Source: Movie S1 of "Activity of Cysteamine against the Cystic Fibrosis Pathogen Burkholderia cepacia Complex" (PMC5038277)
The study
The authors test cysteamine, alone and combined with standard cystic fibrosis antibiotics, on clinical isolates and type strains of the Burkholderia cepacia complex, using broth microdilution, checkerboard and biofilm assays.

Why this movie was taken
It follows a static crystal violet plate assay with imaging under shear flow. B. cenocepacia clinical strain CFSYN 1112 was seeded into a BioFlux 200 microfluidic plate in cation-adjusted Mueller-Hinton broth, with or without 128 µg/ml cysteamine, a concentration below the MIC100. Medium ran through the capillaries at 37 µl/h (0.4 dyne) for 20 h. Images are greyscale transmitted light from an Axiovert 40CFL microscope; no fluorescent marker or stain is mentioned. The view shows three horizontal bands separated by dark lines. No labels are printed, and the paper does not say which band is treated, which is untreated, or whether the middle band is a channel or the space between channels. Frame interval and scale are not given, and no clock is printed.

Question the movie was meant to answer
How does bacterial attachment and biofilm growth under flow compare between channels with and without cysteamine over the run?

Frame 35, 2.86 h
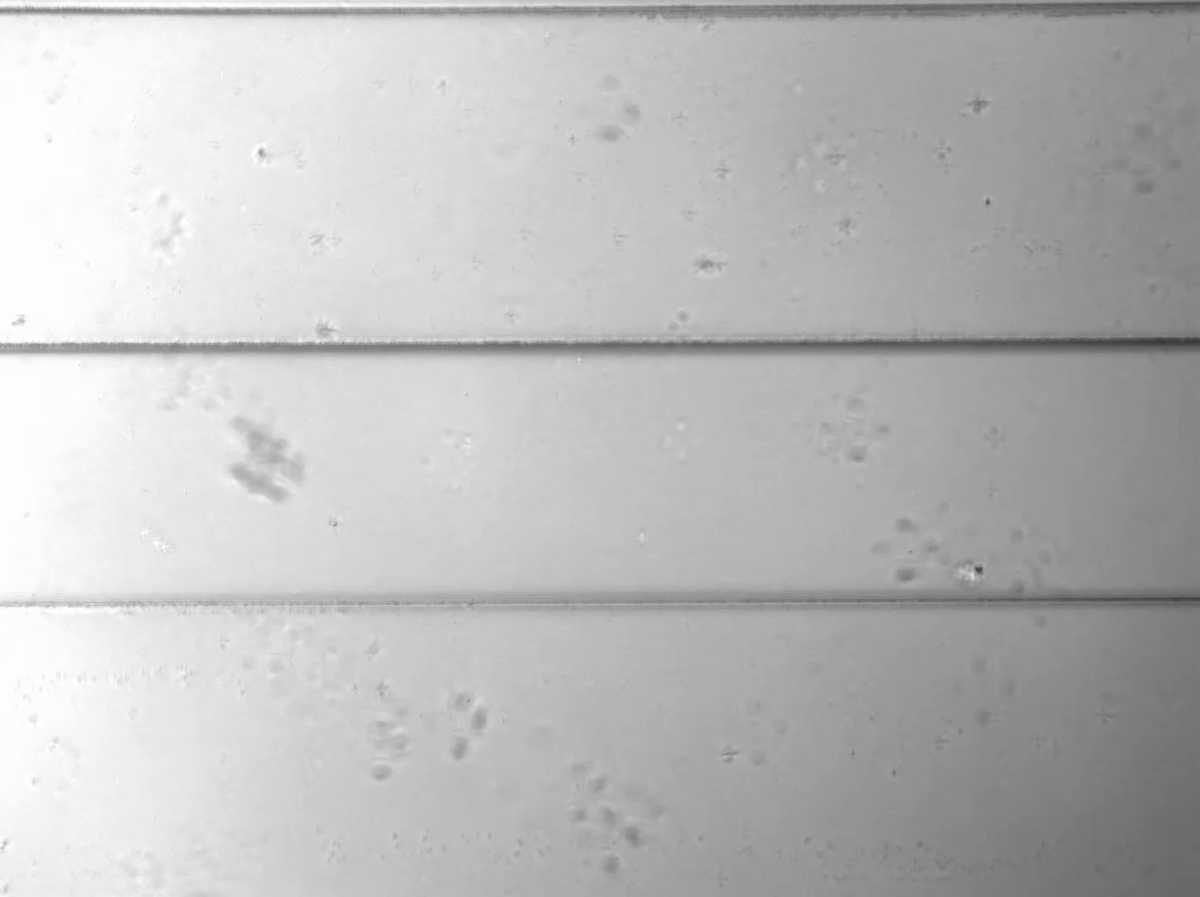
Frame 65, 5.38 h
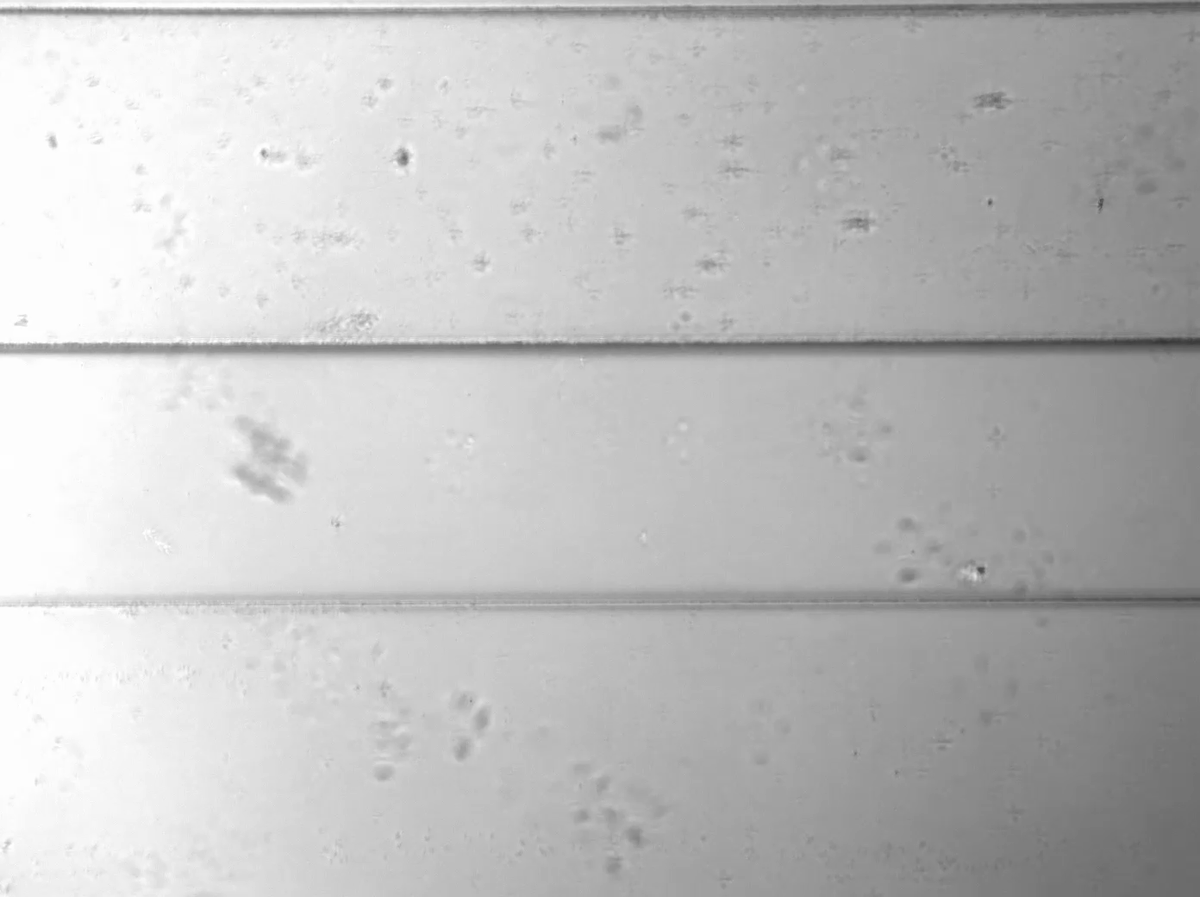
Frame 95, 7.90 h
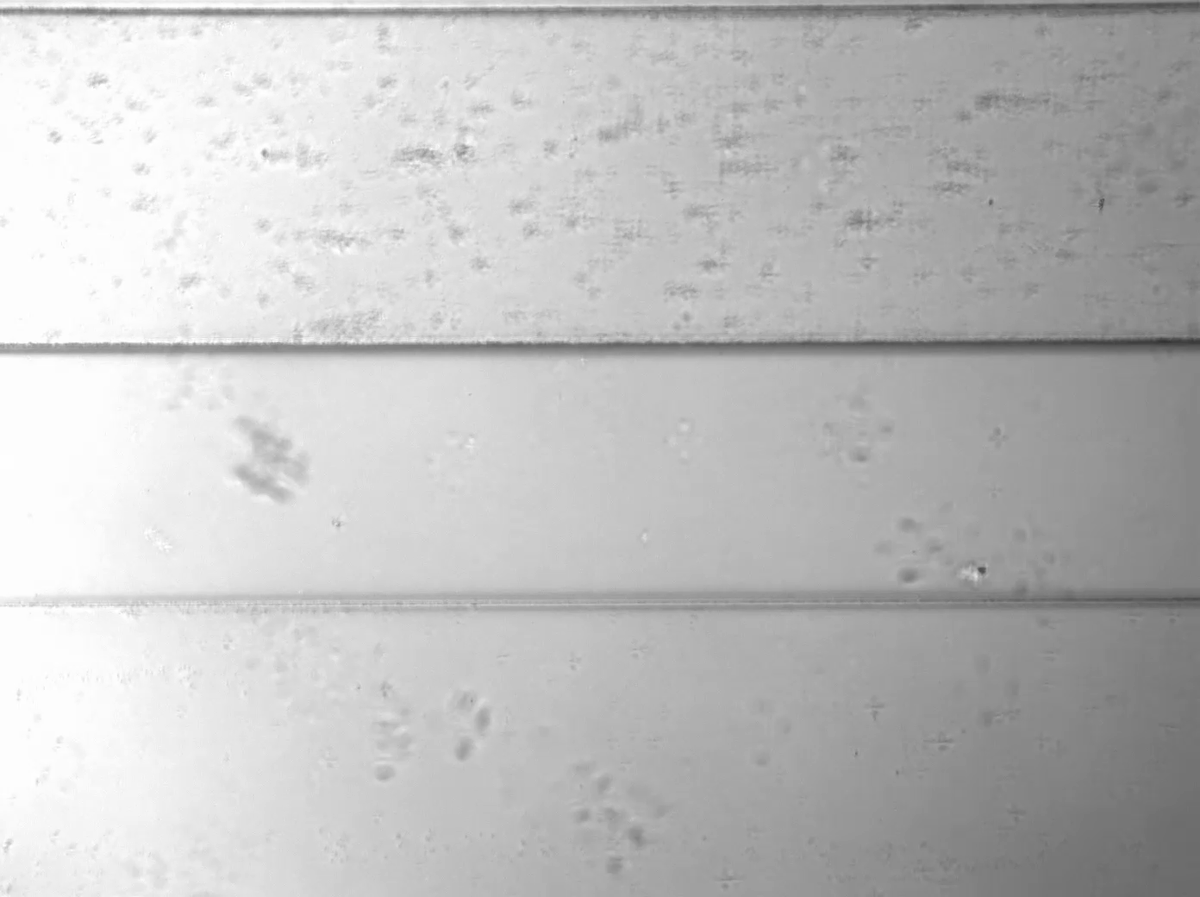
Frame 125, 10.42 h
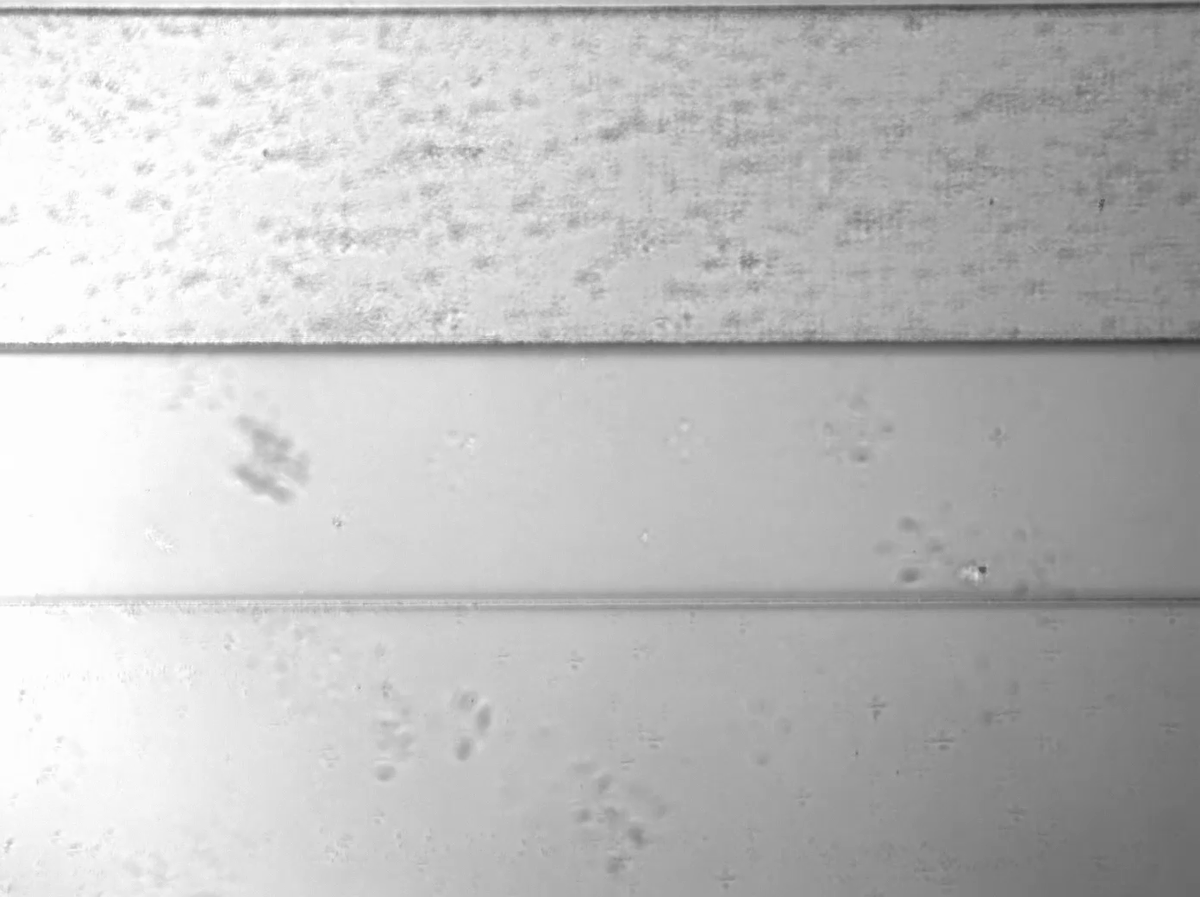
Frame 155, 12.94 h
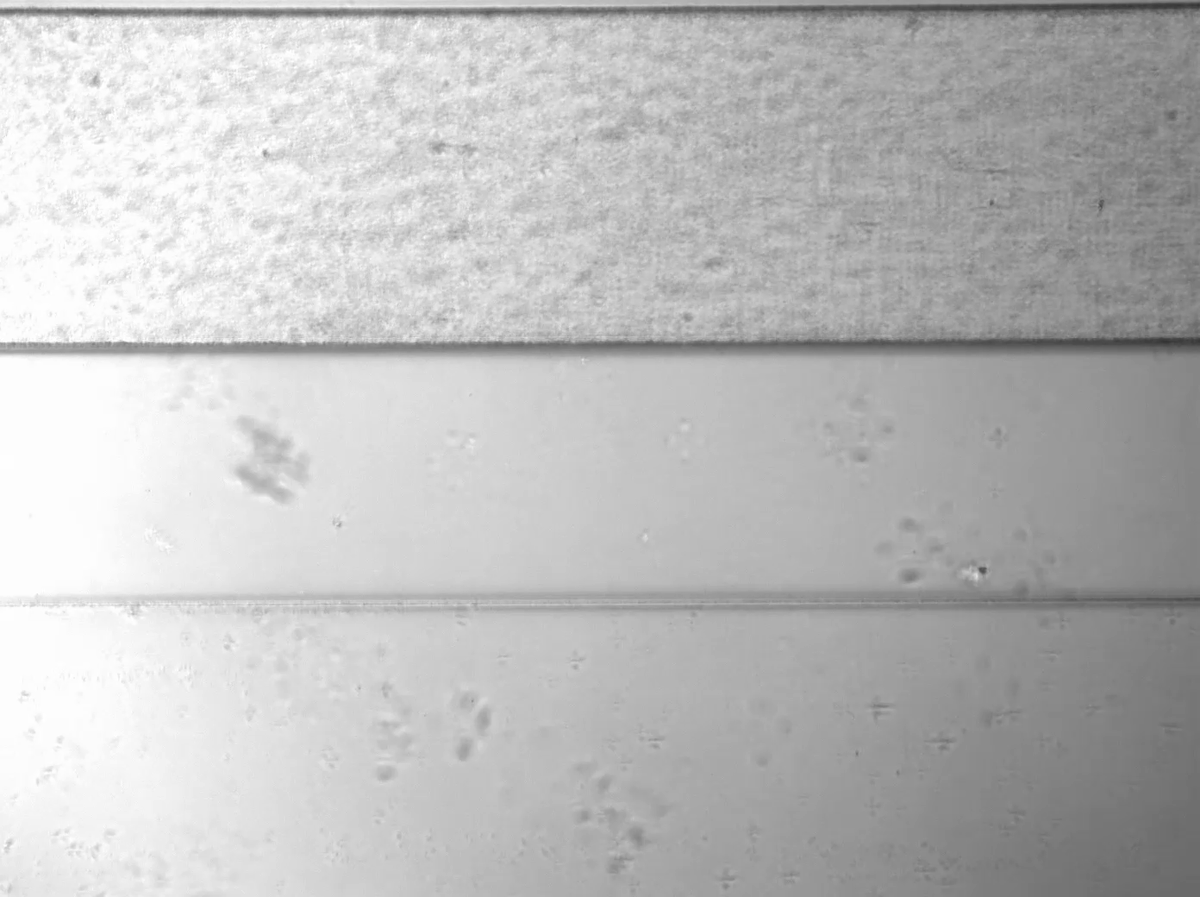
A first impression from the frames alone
Late lines in the confluent carpet reappear where early aggregates loosened into streaks, as if the biofilm kept a positional memory. Seen in frames: three streamwise patches formed at about 5-7 h. One came from the first slowly enlarging clump, one from the dense body that arrived near 5.3 h, and one from the clump near the upper wall first distinct by about 2.3 h. Their contrast is largely lost as the carpet evens out at about 12-14 h. By 14-16 h the beaded line, the anchored pair and the upper-right line stand at nearly the same heights and along-channel positions, and they persist to 20 h. The earlier notes treated the lines as new structures. Inference: the founder aggregates may leave a lasting local difference, such as denser matrix, stickier cells, a sheltered wake or a distinct lineage, that is masked during confluence and later reseeds growth. Alternatives are surface defects that captured both the aggregates and the later material, or chance overlap among many streaks. The match was judged by eye from contact sheets.

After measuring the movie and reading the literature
Two early clumps persist rather than return
Of three late dark lines thought to return where early bacterial clumps had dissolved, two contain dense bodies that never went away, one fades too far to tell, and most early colonies leave no late mark at all.

What could not be tested comes first: there is one channel, no label, no stain and no reused surface, so cause and cell identity are open.

Bacteria settle as scattered cells and clumps, grow into small colonies and merge into an even carpet. The first reader thought three late dark lines return where early clumps had dissolved. All three do lie within about 5-15 pixels, across the stream, of early material. The "return" fails at two of the three. Both bodies of the anchored pair, and the strongest bead of the beaded line, can be followed through the confluent stage. Their lowest contrasts (19.8, 15.3, 18.0) exceed every one of 400 trackers started at random points, whose highest was 8.1. One pair body creeps about 35 pixels downstream; the bead barely moves. They seem to vanish because the surrounding carpet becomes coarse at about 12-13 h; when it smooths they stand out again.

The third place, the upper-right row, really does dim and partly recover. In its dip the tracker does no better than random starts, so I cannot say whether anything persisted there. Hidden residue reseeding growth remains possible at this one site.

Several results speak against a general memory. The clump credited as source of the beaded line faded, and its strongest bead is a different colony 130 pixels downstream. Of 49 early colonies, only 9 keep late contrast beyond the random range, with about 2.5 expected. Of ten late lines at 17-18 h, two overlap early streaks, with one expected. With the three places masked, the carpet still matches its early pattern at 15-17 h, weakly at 17-18 h and not reliably at 19-20 h. Fixed debris contributes little to this. A refocus near 18.4 h sharpens the late lines.

Surface defects are not the simple answer: the one early site with a mark at the start is the one that faded, and the persisting bodies sit on no comparable mark. Invisible chemistry could still pin the fixed bead.

The source paper says only that cysteamine prevented biofilm formation; its figure shows a static assay. Aggregates remaining as structures within a lawn were shown in Pseudomonas flow cells (PMC4807362), and growth from only a subset of settlers in Streptococcus mutans (PMC7070081). What remains new is small: a Burkholderia example of three lasting bodies, in one channel.

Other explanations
1. Hidden memory, erased then reseeding growth (matrix, sticky cells, lineage): about 8%, at most for 1 of 3 places (upper-right row). For: dip and recovery there. Against: at the other two places the bodies never vanish. No stain or label tests it.
2. Surface defects capturing both early and late material: about 7% as main cause. For: end bead fixed within a few px for 15 h; the first slow clump sat on a mark or very early deposit already present at f4-18 (y 241, x 318, -13.8). Against: that marked site is the one that faded; no comparable mark at the end bead (-3.4), pair (-2.1) or upper-right row (-3.9); pair A crept about 35 px. Invisible surface chemistry not excluded.
3. Chance overlap: excluded for the three tracked bodies, but not for most other late lines, 2 of 10 with 1 expected.
4. Imaging artefact: debris and registration do not make the match. Refocus at about 18.4 h exaggerates the lines, and carpet texture makes them seem lost at 12-14 h.

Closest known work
Nearest: PMC4807362 (Kragh et al. 2016, opened): P. aeruginosa flow cells; areas seeded by an aggregate carried a large structure descending from it at 24 h, while single-cell areas became an even lawn. Same: an early aggregate remains a local structure in a lawn. Left as new: only a brightfield example in B. cenocepacia, with creep of one body, three tracked bodies, one channel.
PMC7070081 (Paula et al. 2020, opened): S. mutans; tracked settlers merge into superstructures, and only about 40% of colonizers grow actively; similar in that only a subset matters, no late lines.
PMC10710452 (opened): B. cenocepacia H111 eDNA streamers and surface colonies under flow; attachment positions not followed in the passages read.
PMC8388712 (opened): S. aureus aggregates vs single cells under flow; similar 24 h biofilms, no position tracking in the passages read.
PMC5901778 (V. cholerae, adhesion and flow set lineage patterns; abstract only).

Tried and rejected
Plain phase correlation mis-registered some frames after the refocus (frame 222); replaced by a bounded search plus an upper-band correction. The normalised middle-band control was high (0.62-0.71) from static debris, so amplitudes were compared. Fixed-pixel object overlap misses the crept pair; tracking replaced it. A greedy tracker can always find something, so a 400-start null was added; it supported three bodies and failed the upper-right row and the founder clump. Backward tracks of the x 428 and x 383 beads jump or climb and are not lineage evidence. Checks returned nothing and were rerun as 11 and 24. Literature searches found nothing closer.

